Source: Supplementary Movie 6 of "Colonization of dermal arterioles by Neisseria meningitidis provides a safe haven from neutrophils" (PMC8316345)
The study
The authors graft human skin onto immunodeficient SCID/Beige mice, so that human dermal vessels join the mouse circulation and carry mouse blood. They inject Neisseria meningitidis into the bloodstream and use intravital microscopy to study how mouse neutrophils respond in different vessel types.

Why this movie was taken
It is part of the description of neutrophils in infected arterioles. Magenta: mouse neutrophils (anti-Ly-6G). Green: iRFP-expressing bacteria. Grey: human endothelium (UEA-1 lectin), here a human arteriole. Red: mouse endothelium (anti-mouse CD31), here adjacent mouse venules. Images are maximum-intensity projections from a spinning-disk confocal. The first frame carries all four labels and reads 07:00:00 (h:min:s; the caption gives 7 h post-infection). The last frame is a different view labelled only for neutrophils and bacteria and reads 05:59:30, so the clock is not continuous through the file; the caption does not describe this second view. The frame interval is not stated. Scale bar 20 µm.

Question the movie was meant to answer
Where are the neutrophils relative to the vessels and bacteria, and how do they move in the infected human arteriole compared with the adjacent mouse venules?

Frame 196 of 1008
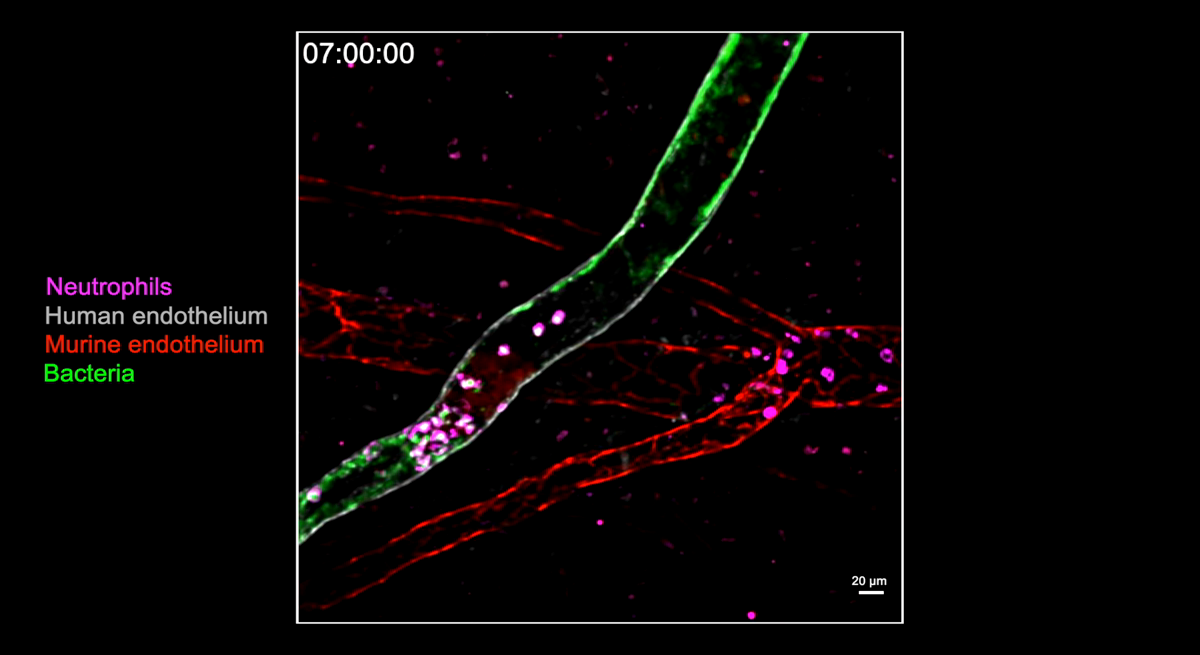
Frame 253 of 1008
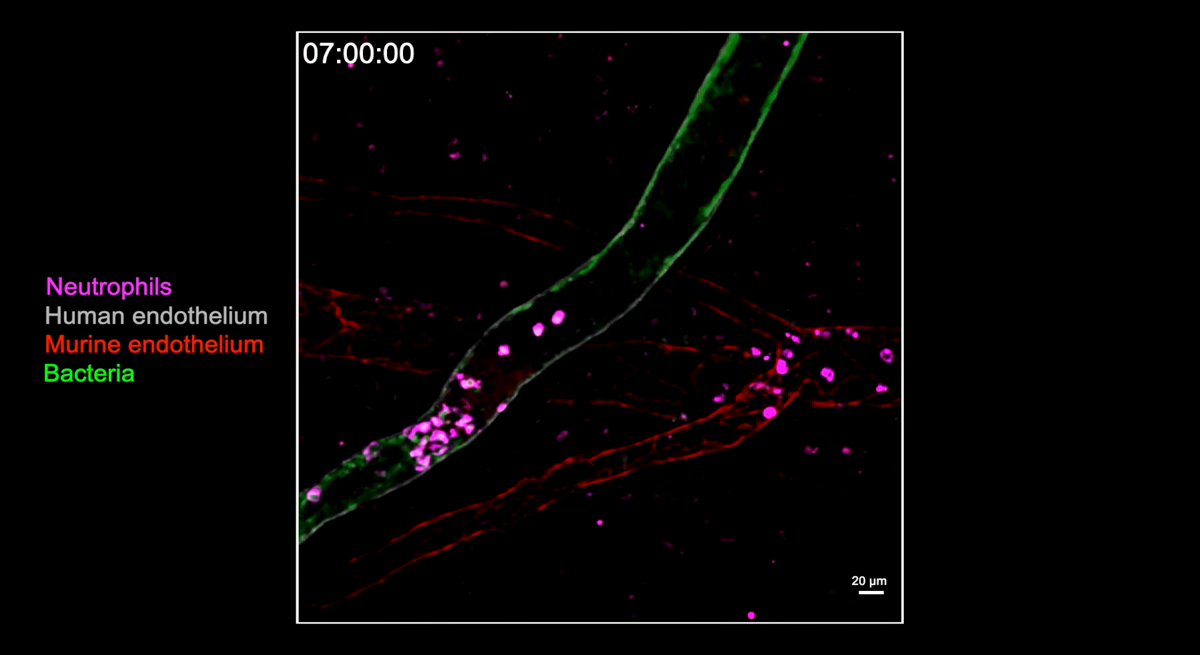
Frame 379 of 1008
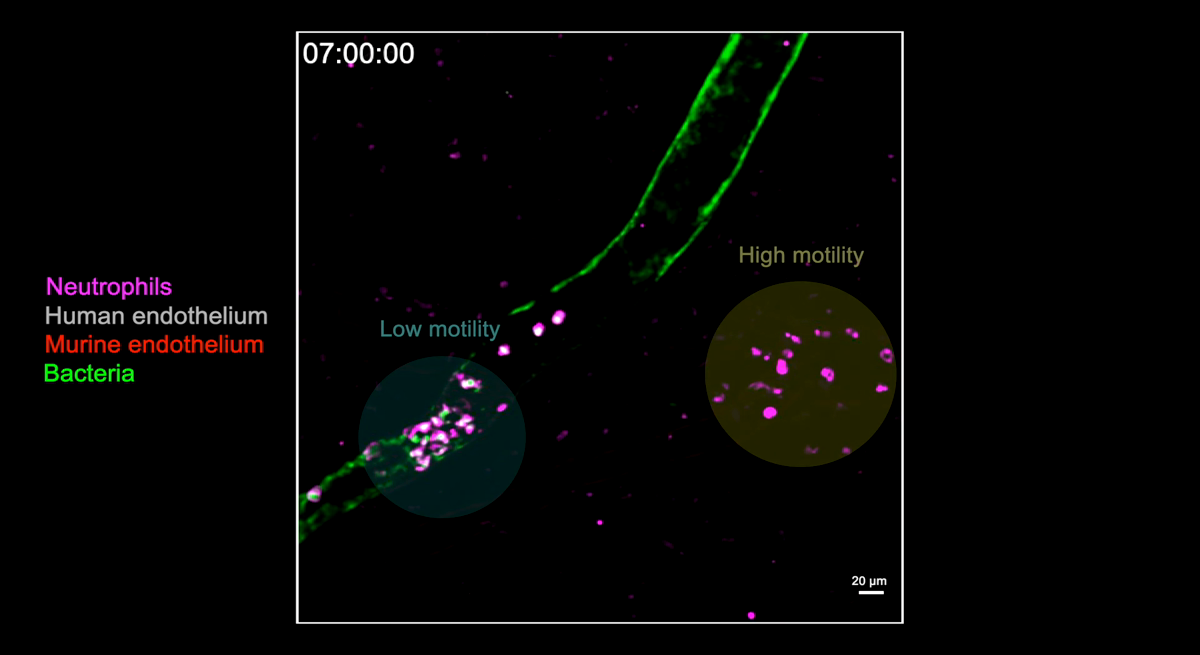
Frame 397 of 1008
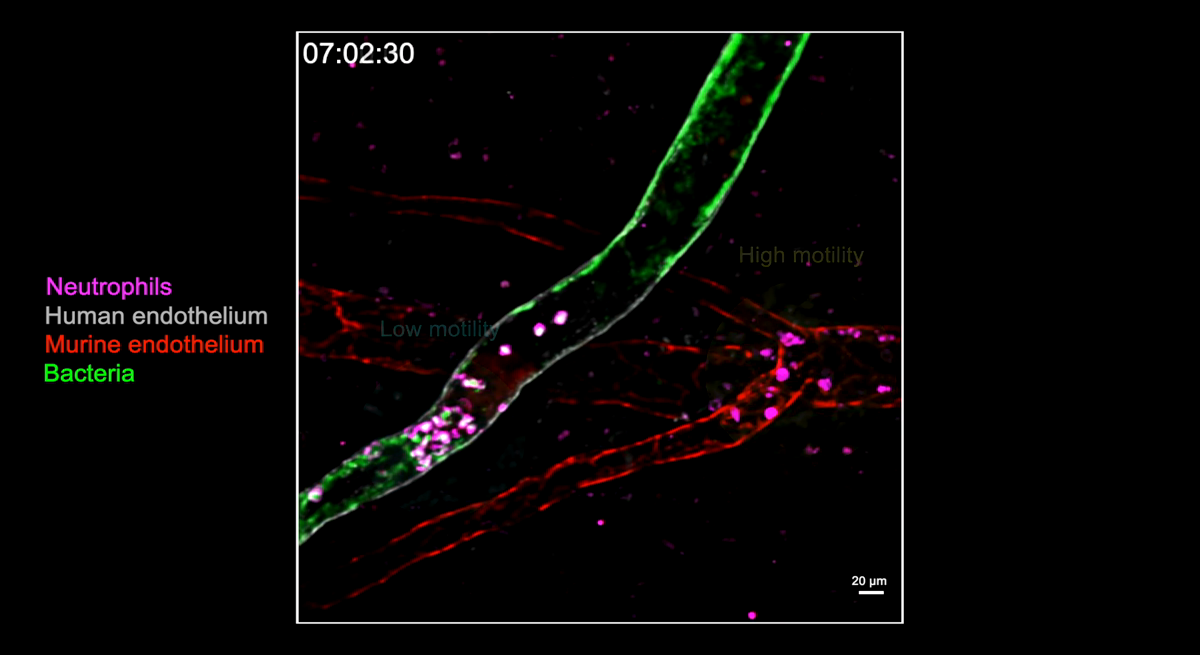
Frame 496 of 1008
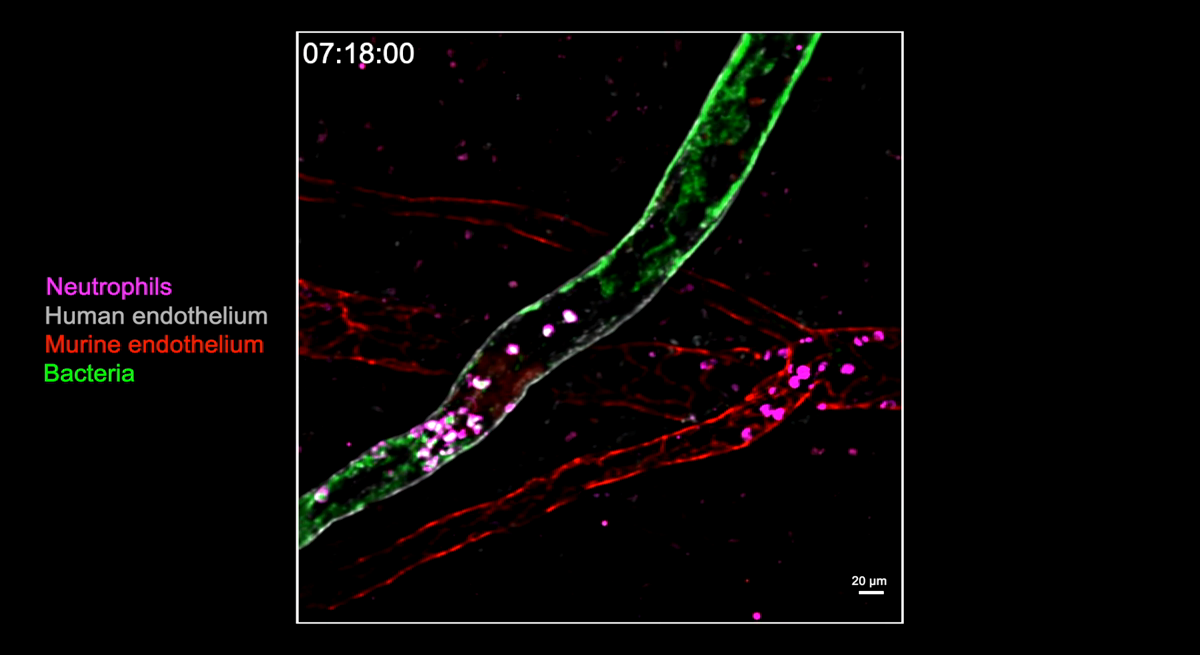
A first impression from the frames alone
Neutrophils ignore the most continuous bacterial coat in the same arteriole. Seen: for 30 minutes the upper segment carries a near-continuous iRFP coat but gains almost no neutrophils, while a dense cluster and a few single cells sit lower down in the same vessel. Known: neutrophil capture depends on adhesion molecules and on shear. Inference: bacterial load alone does not set where neutrophils hold. Local endothelial activation, geometry at the bend, slow flow or platelets may decide it, or the coat may mask or remodel the endothelial surface.

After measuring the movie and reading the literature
Immobile neutrophils cluster in one stretch of arteriole
In one infected human arteriole all 14 neutrophil signals counted at 7 hours lie outside the stretch with the most continuous bacterial lining, but over the next 30 minutes no stretch gains more than about one cell, so this looks more like stalled cells in a clogged vessel than cells ignoring bacteria.

What would decide the cause was not imaged: flow, adhesion molecules and platelets are unlabelled in this vessel, and the film starts after the cluster has formed. What follows is one arteriole.

A neutrophil stops in a vessel only if the wall or something in the lumen catches it, and only if blood still delivers it. The first reader saw an upper stretch lined by meningococci without neutrophils and a cluster lower down, and inferred that bacterial load alone does not set where neutrophils hold.

The pattern is real at 07:00: 0 of 14 counted neutrophil blobs lie in the upper segment, 9 in the cluster, 3 in the middle and 2 in the lower end, while bacteria line 82% and 100% of the upper walls. Two results weaken 'ignore'. No segment gains more than about one cell in 30 min, so arriving cells were never seen to be offered the coat. And the lower stretch has the same areal bacterial fraction (0.153 against 0.150) with 2 cells; Fig. 6d, the same field, shows that stretch densely filled. The late upper counts are also weaker, because the upper wall signal falls from 100 to 31.

Five of five followed single cells stay within 3.5 µm, and the arteriolar pattern is nearly fixed while the mouse venule changes. The 12 arteriolar neutrophil objects carry more green than the 10 venular ones (24-120 against 10-16). I infer few, early, bacteria-laden cells stalled in a clogged vessel. The source paper says this in general: clogging, low motility, stopped flow and no arteriolar E-selectin signal. Against a simple block to entry, about 70% of its arterioles recruit at least one neutrophil (Fig. 4g). Neither account explains this exact site.

Movie 5 gives weak support: 4 of 6 well-covered stretches have no neutrophil signal inside the outline, 2 do, and projection cannot place those cells. Supplementary Fig. 5c shows another filled arteriole without visible luminal neutrophils.

The paper does not, in what I read, discuss a diffuse mouse-CD31-positive patch beside the cluster. In the same model, platelets near bacteria and mild thrombosis at 6 h are known (PMC3554624), so a clot is plausible; a chimeric wall or the crossing mouse vessel is not excluded. Clearance of the bacteria-poor middle stretch also remains open. The main reading is ordinary; the patch is a single lead that needs a platelet label, a flow tracer and earlier frames in many arterioles.

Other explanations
1. Cells held by a mouse-CD31-positive luminal mass, such as a platelet-rich clot, about 0.15 as cause of the site. For: it adjoins the cluster and ends at the walls; platelets carry CD31 (established). Against: 1 patch in 1 vessel, no platelet or fibrin label; a mouse venule crosses nearby; chimeric wall possible; three single cells sit beyond it; order of events unknown.
2. Clearance: neutrophils removed bacteria from the middle stretch, about 0.15. For: the middle has bacterial fraction 0.027 and green-positive single cells; venular clearance is reported. Against: middle green area unchanged (239 to 223 µm²); bacteria persist around the cluster; no frames before 7 h.
3. The coat masks or remodels endothelium, about 0.05. Against: an equally dense lower coat adjoins the cluster; no test possible here.
4. Depth, focus or display hides upper neutrophils, about 0.1. For: two sharp wall lines imply limited depth; upper wall signal falls to 31% of its start, so late counts there are weak; Fig. 6d renders the coat differently. Against: at 07:00, before that loss, both movie and Fig. 6d show none at the top.

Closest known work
Nearest: PMC8316345 (source, opened). Same vessel (Fig. 6d), same conclusion that heavy arteriolar colonization draws few neutrophils, with E-selectin, clogging and stopped flow as reasons. Left over: the segment comparison in one vessel (n = 1) and the CD31-positive patch (n = 1), neither with a tested cause.
PMC3554624 (opened at search passages): same model; mild thrombosis in 3/5 mice at 6 h, platelets close to bacteria, vessels filled with bacteria and cells. Differs: histology, no positions of live neutrophils along arterioles.
PMC12711198 (opened at neutrophil passages): vessel-on-chip with E-selectin and neutrophil response; in vitro.
PMC5908201 (abstract only): meningococcal contact and microvessel thrombosis; no neutrophil positions in the abstract.

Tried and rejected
My earlier phrase 'about thirty outlines' was not a count and is withdrawn; the count is 14 blobs, a minimum in the cluster. Growth of the upper coat (+68%): withdrawn as unreliable because upper wall signal falls unevenly. Fading of the red patch as a clot dissolving: rejected, mouse vessels fade more. Drift: corrected. Frozen repeated frames: excluded from time claims. Bleed-through of Ly-6G into green: rejected, 10 of 10 venular objects at 10-16. Red patch as overlap of the crossing mouse venule: disfavoured, not excluded. Movie 5 whole-tube areas replaced by binned values. The literature searches gave no paper on mismatch within one arteriole by title or abstract; absence there is weak evidence.

